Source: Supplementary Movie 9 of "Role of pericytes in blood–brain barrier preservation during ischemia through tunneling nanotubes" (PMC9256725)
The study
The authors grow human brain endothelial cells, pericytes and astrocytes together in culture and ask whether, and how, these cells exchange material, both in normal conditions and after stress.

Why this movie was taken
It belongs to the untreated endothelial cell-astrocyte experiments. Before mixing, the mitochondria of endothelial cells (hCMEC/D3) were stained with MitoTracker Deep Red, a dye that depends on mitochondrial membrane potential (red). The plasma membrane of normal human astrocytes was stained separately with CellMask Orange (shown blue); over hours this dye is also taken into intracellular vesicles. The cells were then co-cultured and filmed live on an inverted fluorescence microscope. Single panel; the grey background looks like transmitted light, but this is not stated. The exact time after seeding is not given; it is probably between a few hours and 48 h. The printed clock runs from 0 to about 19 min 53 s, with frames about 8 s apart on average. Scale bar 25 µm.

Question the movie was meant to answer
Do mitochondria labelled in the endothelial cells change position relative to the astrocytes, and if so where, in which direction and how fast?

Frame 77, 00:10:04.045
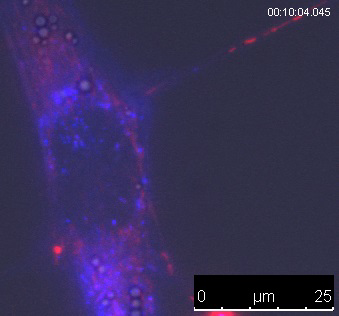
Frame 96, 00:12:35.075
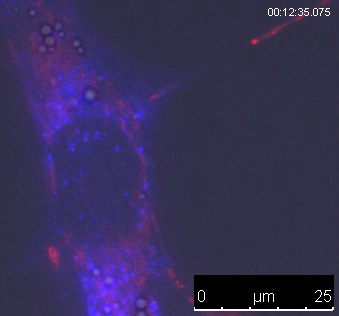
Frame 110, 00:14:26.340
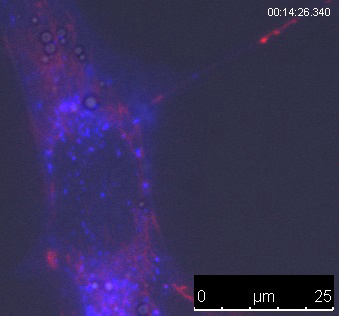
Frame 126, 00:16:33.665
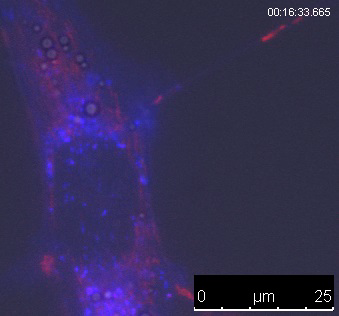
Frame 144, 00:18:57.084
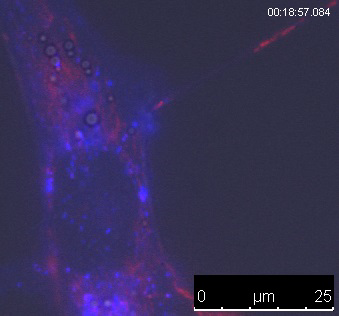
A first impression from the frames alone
A compact, very bright MitoTracker body appears, unfolds into a looped form, fades, and stays nearly in place while the astrocyte's contents flow past. Seen: diffuse signal at about 9:00-9:32 becomes a bright compact body by 10:04, then lobed or ring-like near 12:30, and dims to the level of nearby signal by about 18:57. From 10:04 to about 17:30 it shifts only about 2-3 µm along the cell, while neighbouring droplets in the lower arm shift roughly 6-7 µm. Inference: it is probably not suspended in the moving cytoplasm. It may be in another cell or process above or below, stuck to the surface, or anchored at the cortex. Its brightness resembles the strongly labelled mitochondria rather than the dim internal network, so it is a candidate donor-labelled object that the movie's main process does not explain. The fading could be defocus, bleaching, depolarisation or dye loss. In other cells, damaged mitochondria can form rings or donuts.

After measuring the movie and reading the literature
Dim mitochondria gather into one bright clump
In one astrocyte, seen once, faint stained mitochondria at one edge appear to pull together within a minute into a bright clump that moves less than the cell contents beside it and later fades and thins into a strand.

This is one event in one cell, absent from the sampled frames of three other movies. No z-stack, donor-only marker or potential readout exists here, so whose mitochondria these are, whether they entered the astrocyte, and why they moved are untested.

The bright red body is real, but it does not arrive ready-made. Before it exists, the flank beside the lower nucleus holds a dim red patch about 7 um long, with a thin rod below. In frames 70-76, about 50 s, the signal narrows along the edge while its width hardly changes. Peak brightness rises 3.6-fold, the flank's summed red stays level to within 15-20%, and the regions above and below lose signal as the body gains it. Gathering explains this better than arrival. Brightness alone is therefore no evidence that the body was donor-labelled, which was the first reader's main argument.

The fading is less clear. The peak falls about 4-fold while the wide-box sum falls only from 55k to 47k, so dye loss is not the main cause. But the body also widens across the edge, and one of two tracked droplets loses contrast, so blur may contribute alongside dispersal. By the end a thin beaded line runs above and below the site. A ring is not resolved.

The body shifts 2.3 um while a nearby droplet shifts 5.6 um, so it is not simply carried along. Two rods below it move the other way, at about 0.22 and 0.16 um/s. The first coincides with the brightening, though it could be a retracting tail; the second adds no measurable signal. The flank's red also doubled in frames 40-64, before the body formed, from an unknown source.

Fig. 2A4 supplies context the cropped movie lacks: a donor endothelial cell at lower left sends a red process up this flank, marked as a TNT, with the body visible but unmarked near its end. The second route is thus already in the paper; the dynamics are not described in the passages I read.

In lamp-and-camera imaging defocus also conserves summed light. Steady droplets at the onset argue against a focus jump, but a process tilting in z is not excluded. The early patch looks continuous with the astrocyte's own dim network.

The nearest paper I opened shows tubules shortening into bulbs after an uncoupler. What is left as new is a single untreated case of local gathering beside a marked donor process: modest interest, mechanism open.

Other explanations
1. Object or process moving or tilting through focus (about 25%). The live microscope is lamp-and-camera (Fig. 1B calls it widefield), and there defocus also conserves summed light. Against it for the onset: steady droplets, narrowing mainly along the edge, a tracked rod end. For it in the fading phase: widening on both axes, and one droplet losing contrast after f106.
2. One astrocyte tubule retracting into a ball, through depolarisation or light stress (about 25%, overlapping with the best account). For: the rod is drawn into the body in about 24 s; CCCP-treated tubules shorten into a bulb (PMC5762872). Against: no uncoupler here, and a second separate rod came from farther below. Potential was not measured.
3. Bleaching or dye loss: not the main cause of the 4-fold peak fall, since the wide-box sum goes only from 54.7k to 47.4k. But it may contribute: upper-cell red falls 164k to 120k from f77 to f151 and lower-arm red by about half, though cell movement affects both boxes.
4. Surface debris (under 5%): it forms from dim material and disperses.
5. Codec or display artefact (under 5%): it persists over 70 frames. Sharp cut-offs of weak signal near y=272 and 304 are probably compression blocks and limit rod-end tracking.

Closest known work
Nearest opened: PMC5762872 (passages): after CCCP, tubules shorten along the long axis into a bulb without fission, over minutes. Same: axial collapse into a compact body. Differs: untreated cell, under a minute, possibly several mitochondria, later dispersal. PMC9256725 (source, opened): same object and TNT in Fig. 2A4, dynamics not described. PMC13578765 (opened, passages): glioblastoma-astrocyte transfer by TNT; no stationary cluster in the passages found. PMC10598779 (opened, abstract only matched): live mitochondria in GFAP-positive TNTs. Abstract only, not opened: PMC13030966 (MitoTracker passes from astrocytes to neurons without mitochondria) and PMC10691360 (mitochondria shorten 60-80 s into photo-oxidative stress). Left as new: only the untested possibility of a brief gathering point where a donor process meets an astrocyte, seen once.

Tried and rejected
Arrival of one ready-made bright object: disfavoured by the flank sum. Bleaching as main cause of fading: disfavoured, not excluded as a contributor. Focus jump at f72-76: none in the droplets. Splice: frame differences over f60-90 show none; the large jumps are at the first and last frames. Second rod feeding the body: no mass gain seen. My earlier description of fading as a simple reversal was dropped, because the across-edge width also grows; after f100 the along-edge width is contaminated by strands entering below.

